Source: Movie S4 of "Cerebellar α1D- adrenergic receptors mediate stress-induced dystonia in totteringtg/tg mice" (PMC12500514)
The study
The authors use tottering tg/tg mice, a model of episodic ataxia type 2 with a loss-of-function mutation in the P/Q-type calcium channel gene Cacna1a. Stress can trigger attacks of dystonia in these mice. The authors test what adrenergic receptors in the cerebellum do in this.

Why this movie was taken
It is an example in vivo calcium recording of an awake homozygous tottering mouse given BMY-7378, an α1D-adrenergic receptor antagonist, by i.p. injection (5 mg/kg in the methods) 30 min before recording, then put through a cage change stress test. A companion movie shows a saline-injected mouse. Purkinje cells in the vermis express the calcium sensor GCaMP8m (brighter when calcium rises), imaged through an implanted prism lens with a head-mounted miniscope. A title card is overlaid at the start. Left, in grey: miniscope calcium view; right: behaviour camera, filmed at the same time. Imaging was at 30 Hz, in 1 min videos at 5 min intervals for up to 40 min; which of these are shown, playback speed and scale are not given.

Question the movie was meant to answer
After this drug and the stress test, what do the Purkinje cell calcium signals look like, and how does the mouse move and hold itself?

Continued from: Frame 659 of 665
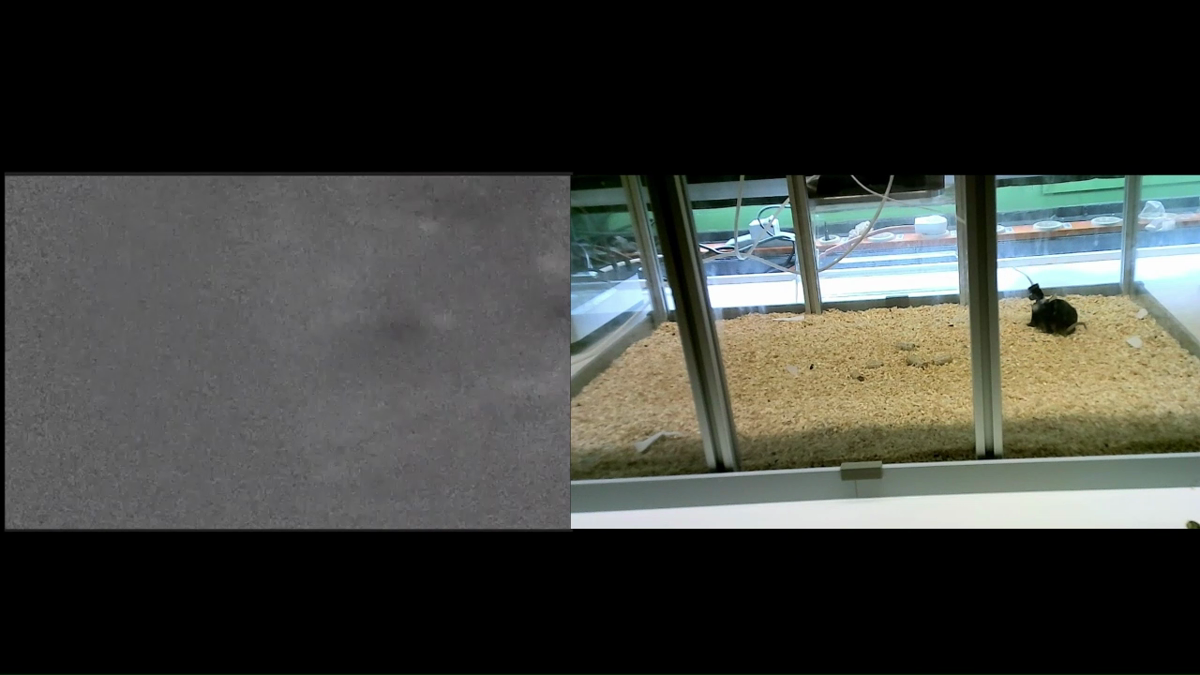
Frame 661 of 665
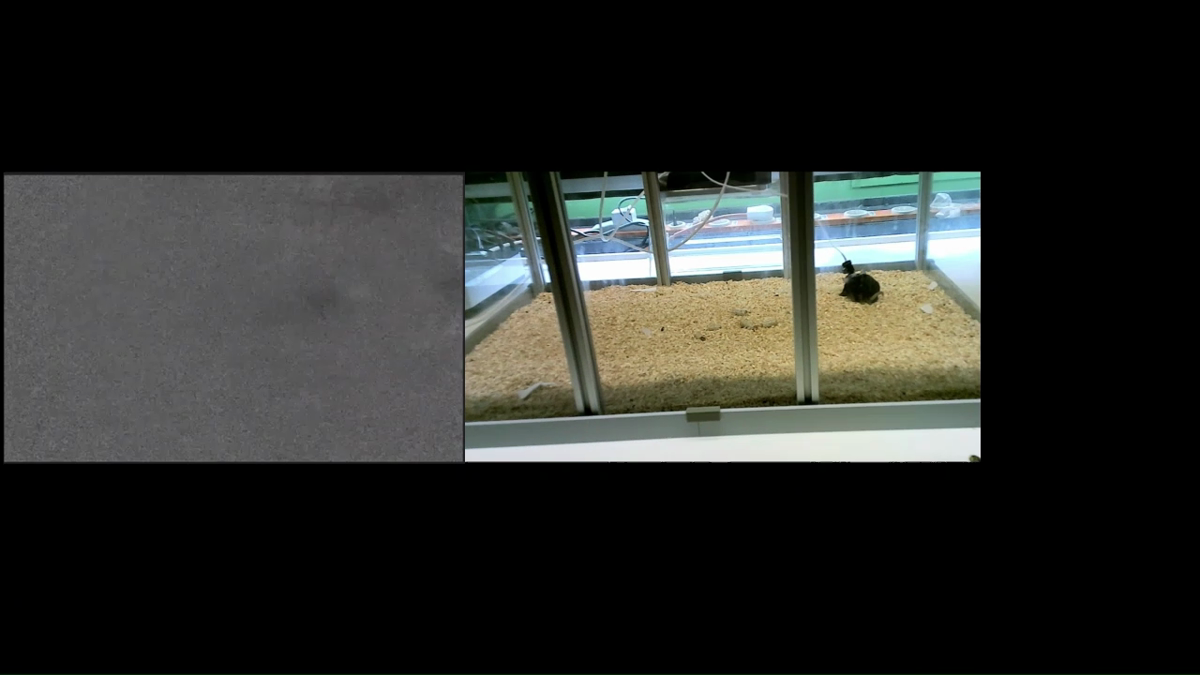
The Purkinje cells slip back toward low calcium, so the weak recovery in the previous note does not build into another shared event. The faint GCaMP8m patches at the upper margin give way to a slightly darker area, and only one weak spot remains beside the dark core. Lower climbing fibre input and spiking could explain this, but the change is small, and both views shrink here through video editing, which makes fine brightness differences unreliable. The core keeps its place relative to the tissue, as expected if the same central cells remain below their earlier level, whether from lower calcium, bleaching or background subtraction.

The mouse holds the same pose, trunk rounded and head raised, with no jerk, twisting or stiff limb extension visible. Its unchanged place and posture suggest that the recording simply continues through the edit. The low phase therefore has no obvious motor counterpart, though its paws are too small here to exclude mild dystonia.

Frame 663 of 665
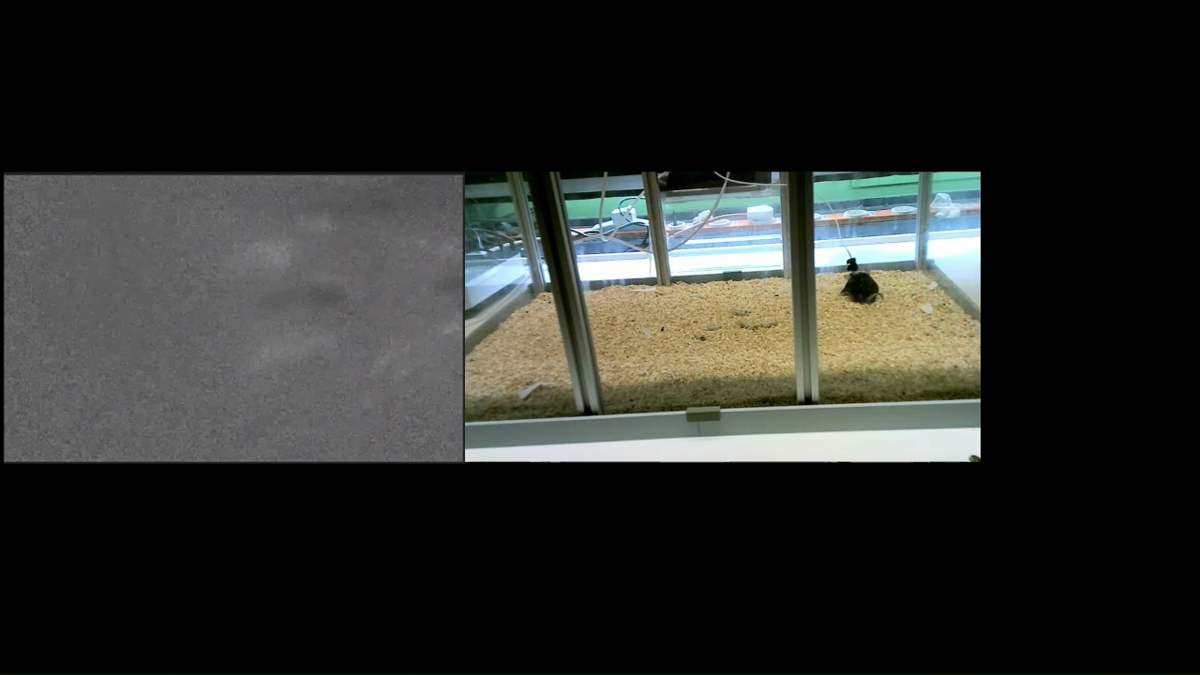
Several groups of Purkinje cells raise calcium together again, ending the low phase within two frames. GCaMP8m brightens modestly in a patch on one side of the dark core, in a broader band on its other side and in smaller spots toward the outer and upper margins. The previous note's "does not build into another shared event" therefore held only briefly. The near-simultaneous onset in separated groups, with no visible front, again fits an olivary volley reaching several microzones through climbing fibres, though parallel fibre input or unresolved spread could contribute. The picture size is the same in both frames, so the video edit is an unlikely cause.

The dark core stays dim while tissue on both sides brightens. Its cells responded in earlier shared events, so they are probably not recruited by this volley, or respond too weakly to lift a lowered baseline.

The mouse draws its head back over a rounded trunk without visible twisting or limb extension. This small movement could accompany the volley or shift the tissue slightly, but no overt attack is visible, and mild dystonia remains untested.

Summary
Purkinje cells inhibit the cerebellar nuclei and so shape posture and movement. Parallel fibres drive small dendritic calcium rises and climbing fibres large ones, normally with much entry through P/Q-type channels, which are impaired in tottering mice. In this BMY-7378-treated mouse, the cells alternated between low calcium, small local events and shared ones. GCaMP8m was almost even at frame 59, patchy by 63 and widely raised at 85. Broad rises returned in a run at 209–235, then at 251, 443, 503 (the strongest), 531 and 593. The upper margin also fired strongly largely on its own (127, 159, 323). Most events faded within about ten frames, but one overlapping run lasted nearly twenty (377–395). Synchronous climbing fibre volleys probably explain them, with possible parallel fibre input. Low phases deepened at 413–423, 529, 581–589 and 651. The mouse sat, walked (107–147), turned, lay almost still (341–383), entered open bedding (by 501), turned and walked again (551–659). A modest shared rise came at 663. Playback speed is unknown, so intervals cannot be converted to seconds.

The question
Largely answered for this example. After the drug and stress test, Purkinje cell calcium was intermittent, patchy and sometimes broadly shared. Most shared rises appeared together in separate groups; a few were ordered, from the upper margin to the centre (127–133), from the lower to the upper part (377–381), or from the margin outward (499–503), so spread is not excluded. The mouse moved with direction and held a compact, supported posture, most clearly at 501–529 and during the turns at 551–659. I saw no stiff limb extension, sustained twisting or collapse, which agrees with the authors' "no dystonia" label for a severe attack. Mostly hidden paws leave mild dystonia or ataxia untested. In the companion saline movie, labelled as dystonia, the mouse stays hunched near one post for much of the film, and calcium in the responsive region swings about 1.7 times as much relative to the field's brightness. Display scaling and the imaged tissue differ, so two single animals cannot show that α1D blockade prevented an attack.

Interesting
1. Broad calcium events occurred while the mouse barely moved (251, 377, 503, 531). Synchrony alone may not trigger dystonia; since events in the saline example are also brief but larger, their size or recurrence may matter. I am moderately sure of the dissociation, less of its meaning. Limb EMG with calcium recording in several mice per treatment, then timed optogenetic climbing fibre stimulation, would test this.

2. The upper margin, central patch and outer edge brightened sometimes alone, sometimes together (127, 247, 323, 443, 503). They may be microzones with variable olivary coupling. Confidence is low to moderate, because dendrites are unresolved and fine detail shows tissue shift (65, 331, 503–509). Two-photon imaging of single dendrites with zebrin mapping would help, as would blocking olivary gap junctions.

3. The places that went dark were the places that had varied most: the late "dark core" was bright at 85, 251 and 503. The whole view also dims, by about 37% on the opposite side and 50% in the responsive region. Reduced spiking, sensor bleaching or background subtraction could each do this, and a fixed vessel could not do it alone. Confidence in a neural cause is low. Raw fluorescence, a calcium-insensitive reference fluorophore and simultaneous unit recording could separate them.

